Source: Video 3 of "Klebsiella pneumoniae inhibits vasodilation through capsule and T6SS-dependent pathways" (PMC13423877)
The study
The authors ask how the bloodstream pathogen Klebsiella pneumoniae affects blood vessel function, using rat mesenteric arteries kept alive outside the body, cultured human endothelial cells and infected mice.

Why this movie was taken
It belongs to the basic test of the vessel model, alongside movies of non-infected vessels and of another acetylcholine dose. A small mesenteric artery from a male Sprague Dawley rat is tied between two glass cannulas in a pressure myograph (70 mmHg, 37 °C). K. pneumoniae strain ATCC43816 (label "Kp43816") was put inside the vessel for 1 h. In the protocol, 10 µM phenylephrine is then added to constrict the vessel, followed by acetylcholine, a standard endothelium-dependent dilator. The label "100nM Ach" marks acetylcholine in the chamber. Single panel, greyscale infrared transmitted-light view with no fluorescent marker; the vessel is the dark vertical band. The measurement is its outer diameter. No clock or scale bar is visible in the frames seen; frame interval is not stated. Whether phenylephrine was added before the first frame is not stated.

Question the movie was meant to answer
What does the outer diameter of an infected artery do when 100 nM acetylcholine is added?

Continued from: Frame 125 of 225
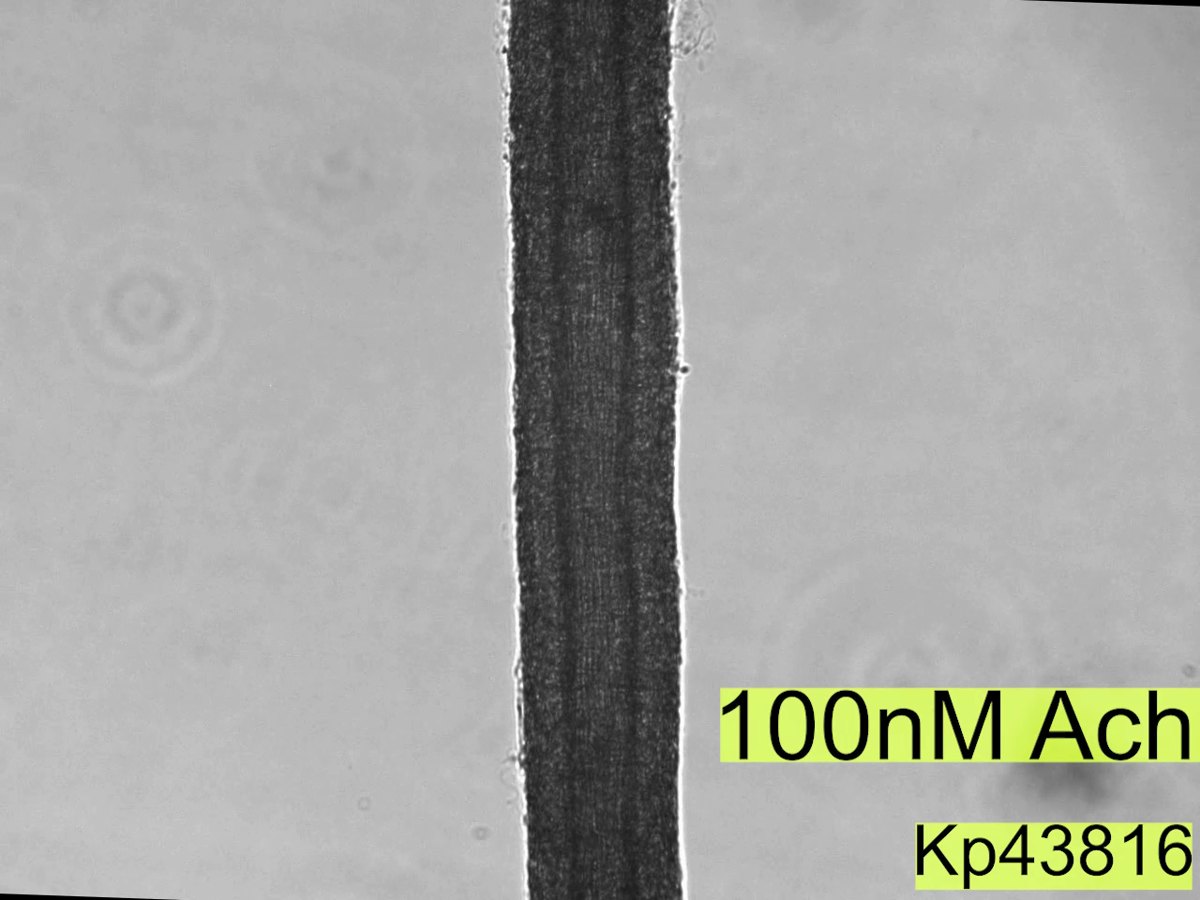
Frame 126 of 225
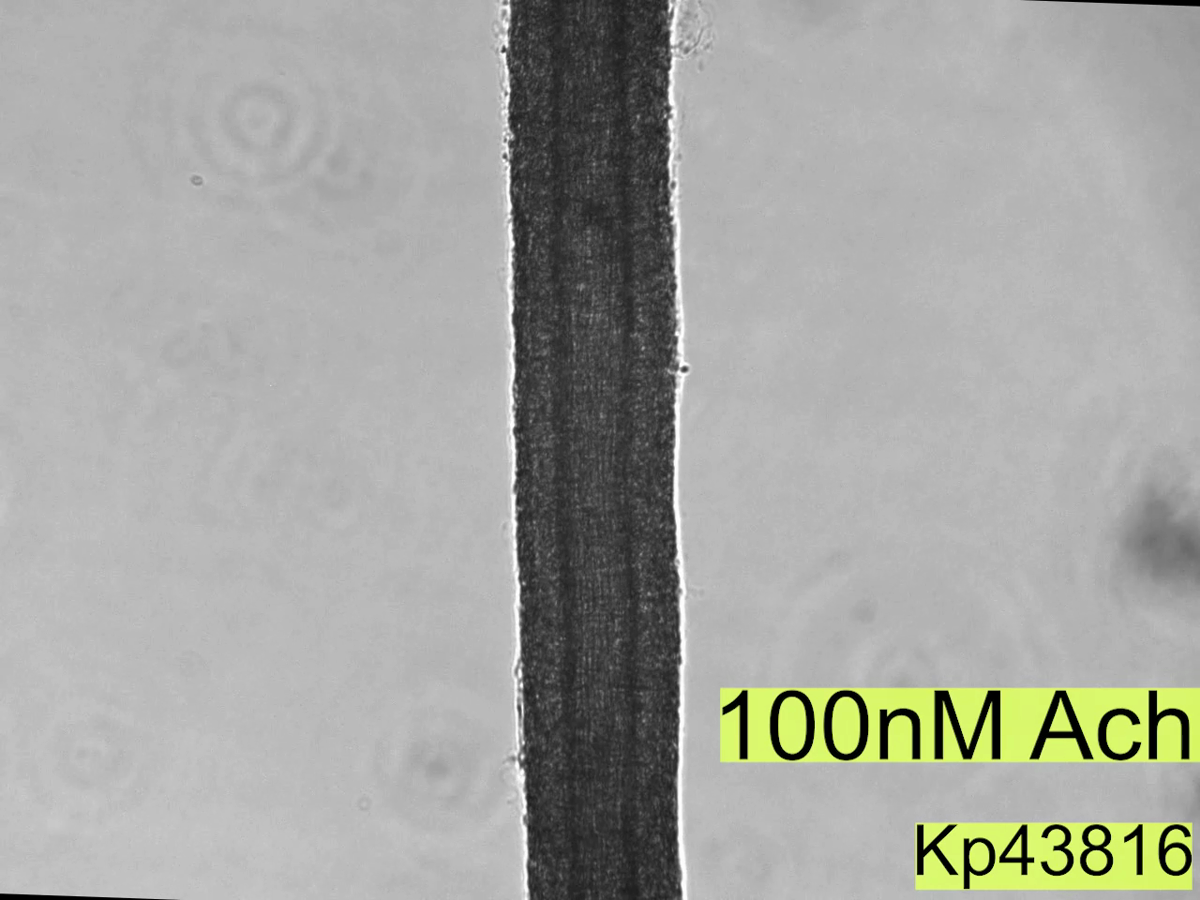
The infected artery did not visibly change over this single frame: its muscle keeps both outer walls and the narrow lumen in place, so dilation to acetylcholine has still not begun.

Suspended material beside the vessel shifts by roughly a vessel width or more between these neighbouring frames, if it is the same clump, while the wall stays still. The bath is therefore probably carrying solute to the adventitia quickly relative to the frame interval, leaving diffusion through the wall as the main delay. For a small molecule crossing a thin arterial wall, that usually takes seconds. This makes slow delivery a somewhat weaker explanation for the 43 or so silent frames, but does not exclude it, because the drug itself is invisible and the interval is unknown. Weak endothelial signalling and muscle that cannot relax both remain possible.

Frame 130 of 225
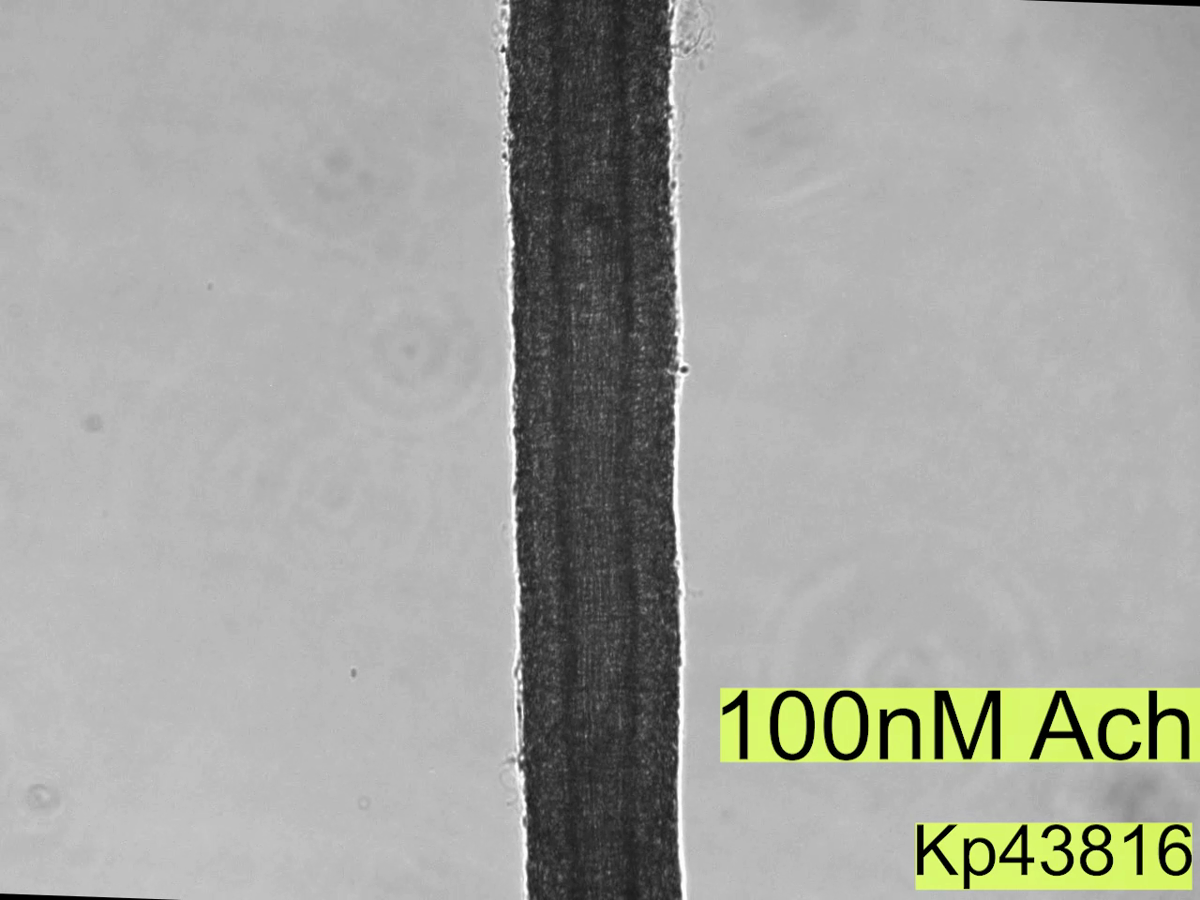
The infected artery did not visibly change: about 47 frames after acetylcholine was first marked, the smooth muscle still holds both outer walls and the narrow lumen in place, in every frame of this interval. No small widening comes and goes, so the muscle is not showing even a brief partial relaxation.

Tone this steady, without the rhythmic cycling seen early in the recording, means that contraction is still balancing the internal pressure. Any nitric oxide or hyperpolarisation from the endothelium is too weak to shift that balance. This adds a little weight to a failed dilation without showing whether the endothelium or the muscle is responsible.

The bath keeps turning over quickly relative to the frame interval, though that does not say when acetylcholine reached the endothelium.

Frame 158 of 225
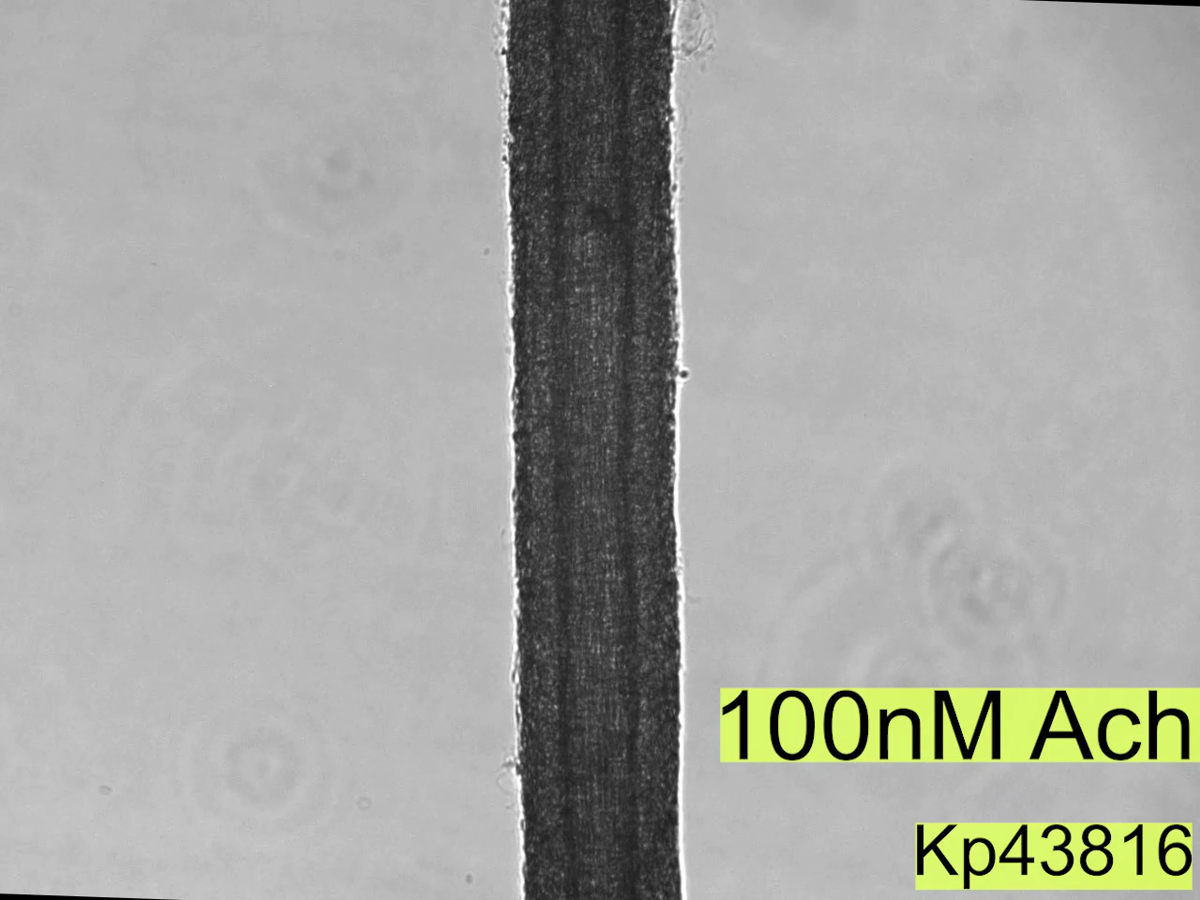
The infected artery's muscle appears to contract briefly and recover instead of dilating. Around frames 136 to 143 the diameter falls by 1–2% and the mid-segment lumen narrows from about 65 to 60 units of image width, before the vessel reopens by frame 147 to about 1% wider than at the start of the interval. The segment lengthens slightly as it narrows and shortens again as it reopens. Early vasomotion showed the same coupling, so a slow, isolated contraction is likely, though a small pull along the mounted vessel could look similar.

About 75 frames after acetylcholine was first marked, most of the vessel is still within about 1% of its width at the start of the interval. Only the end that was narrowest has begun to widen, by about 2%, mainly because one wall moves outward. This could be slight local slackening or a shift of the vessel in its mount; it is far short of the two-thirds widening in the study's non-infected artery.

Continued tone suggests that the muscle's contractile drive, probably from phenylephrine, still outweighs the nitric oxide and hyperpolarisation reaching it.

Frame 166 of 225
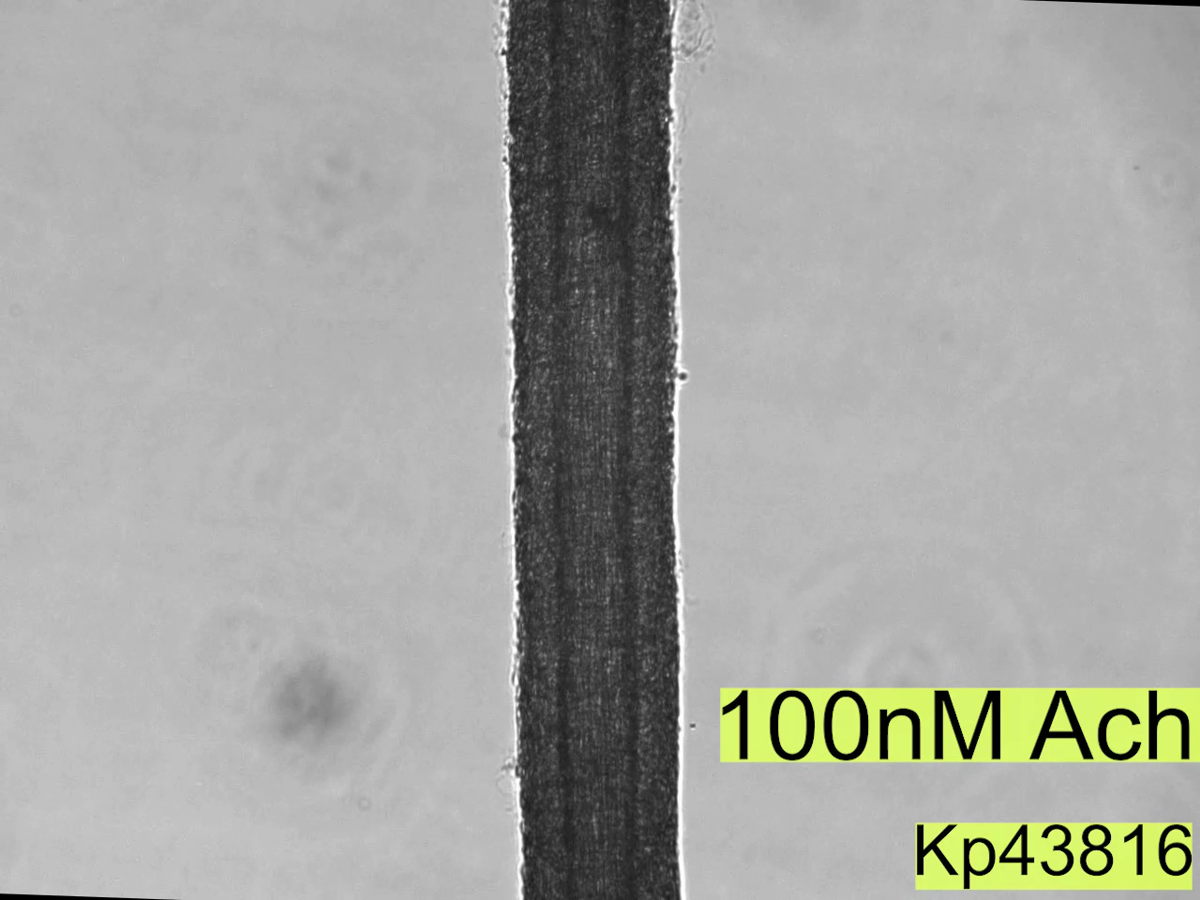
The infected artery has still not dilated as a whole, about 83 frames after acetylcholine was first marked. Over most of the segment the muscle holds its outer diameter, which slips back by about half a percent. At the end that was narrowest, the wall continues to ease outward, by a little under 1%.

The adventitial speck and the tag on the opposite wall creep about another 1% of a vessel width in the same direction along the vessel. Features over most of the segment move that way together while the background stays fixed, so this is mainly a small displacement of the mounted segment. That makes a mechanical cause possible for the widening at one end too, although slight local relaxation cannot be excluded.

The maintained tone implies that endothelial signals, if any reach the muscle, are still not lowering its calcium or myosin phosphorylation enough to yield to the internal pressure. The longer silence adds modestly to the case for a failed response, without locating the fault in endothelium or muscle.

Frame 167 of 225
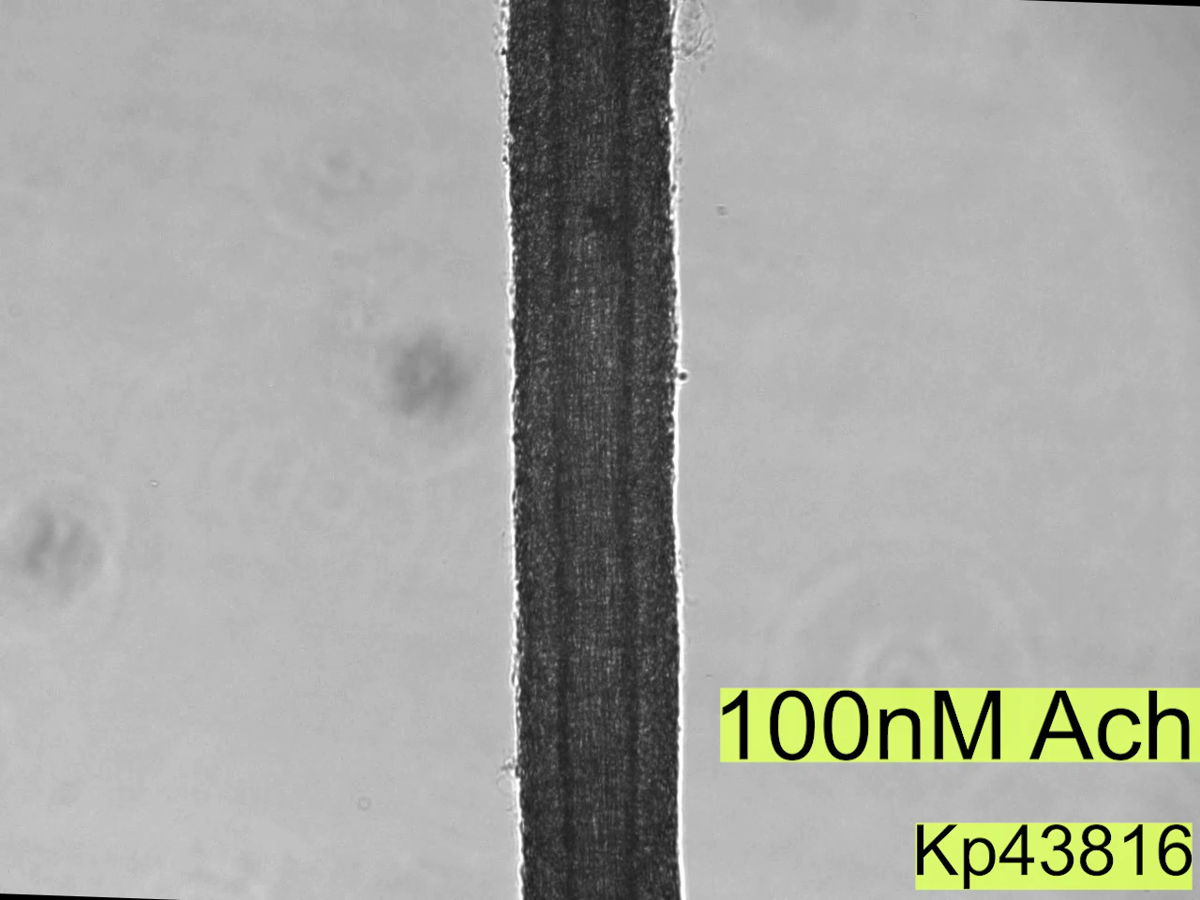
The infected artery did not visibly change over this single frame, about 84 frames after acetylcholine was first marked: its smooth muscle keeps both outer walls and the narrow lumen in place, so the vessel has still not dilated. The adventitial speck also stays put, so the slight lengthwise creep does not continue here, and nothing suggests that the wall is slackening further.

The only clear movement is in the bath, where loose material changes place between neighbouring frames while the artery stays still. The muscle's tone is therefore not being disturbed by flow around it, and any endothelial nitric oxide or hyperpolarisation remains too weak to shift the balance against contraction. One more silent frame adds almost nothing to the choice between weakened endothelial signalling and muscle that cannot relax.

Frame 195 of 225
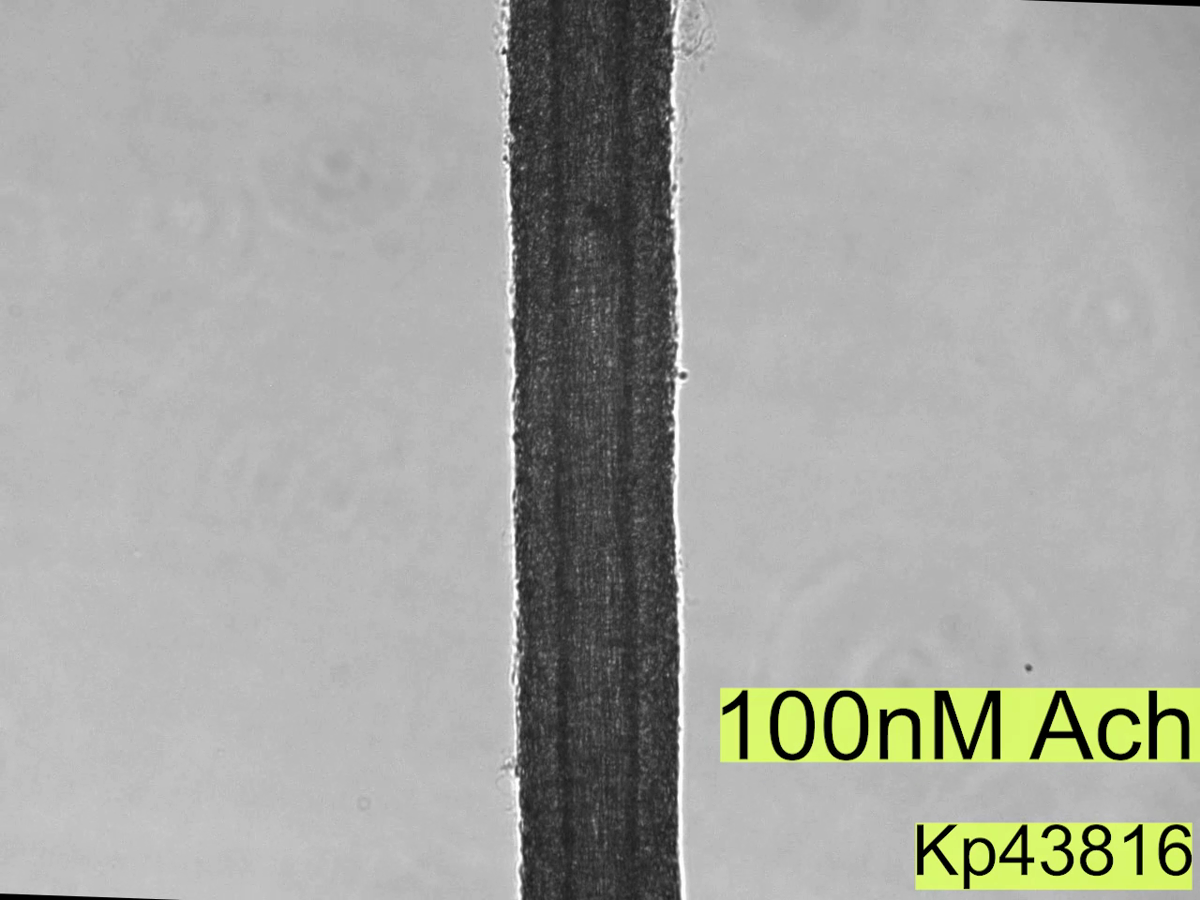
The infected artery has still not dilated as a whole, about 112 frames after acetylcholine was first marked. The smooth muscle holds the outer walls and narrow lumen to within about 1%, and the artery has now been watched with drug for longer than without it. A late response is therefore less likely, though the time this represents is unknown. The widening at the end that was narrowest has nearly stopped, adding less than 1% here.

The contraction varies only in shallow slow waves, so the muscle's calcium entry and myosin phosphorylation are probably still sustained by phenylephrine. Any endothelial nitric oxide or hyperpolarisation remains too weak to overcome that drive.

The dose itself is an unlikely culprit. In the study's non-infected vessel, 100 nM acetylcholine widened a similarly constricted artery by about two thirds. In another rat resistance artery, from the cremaster muscle, stronger α1-adrenoceptor activation enhanced acetylcholine dilation rather than blunting it (PMC5949301). One control vessel is still not a population, and vessels differ in sensitivity.

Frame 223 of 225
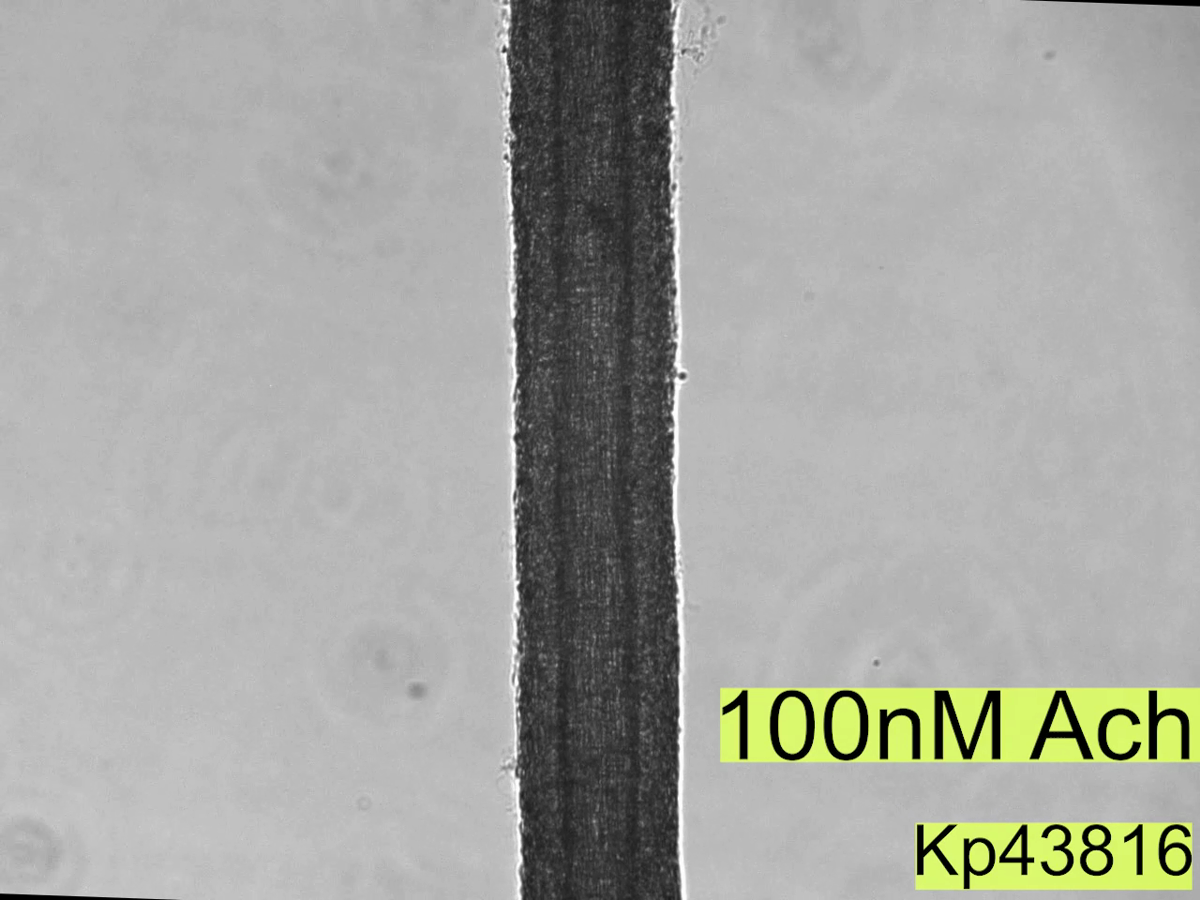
The infected artery nears the end of the recording still constricted. About 140 frames after acetylcholine was first marked, most of the segment is about 2–3% narrower than its early average, with no late widening and without the early vasomotion. Only the end that was narrowest is wider, by about 4% since acetylcholine appeared, and it does not gain further in this interval. Within this movie, then, 100 nM acetylcholine produces no dilation of the artery as a whole.

An artery already near its fully relaxed calibre could not dilate either, but that is unlikely here. If the inner dark lines mark the lumen edges, each wall is more than half as thick as the lumen is wide. The study's non-infected vessel started with a similarly constricted look and widened by about two thirds, so this muscle probably had ample room to relax.

The likeliest reading is that the endothelium, exposed to Klebsiella from the lumen, delivers too little nitric oxide or hyperpolarisation to overcome sustained contraction. Muscle unable to relax and mounting damage would look alike in a single vessel.

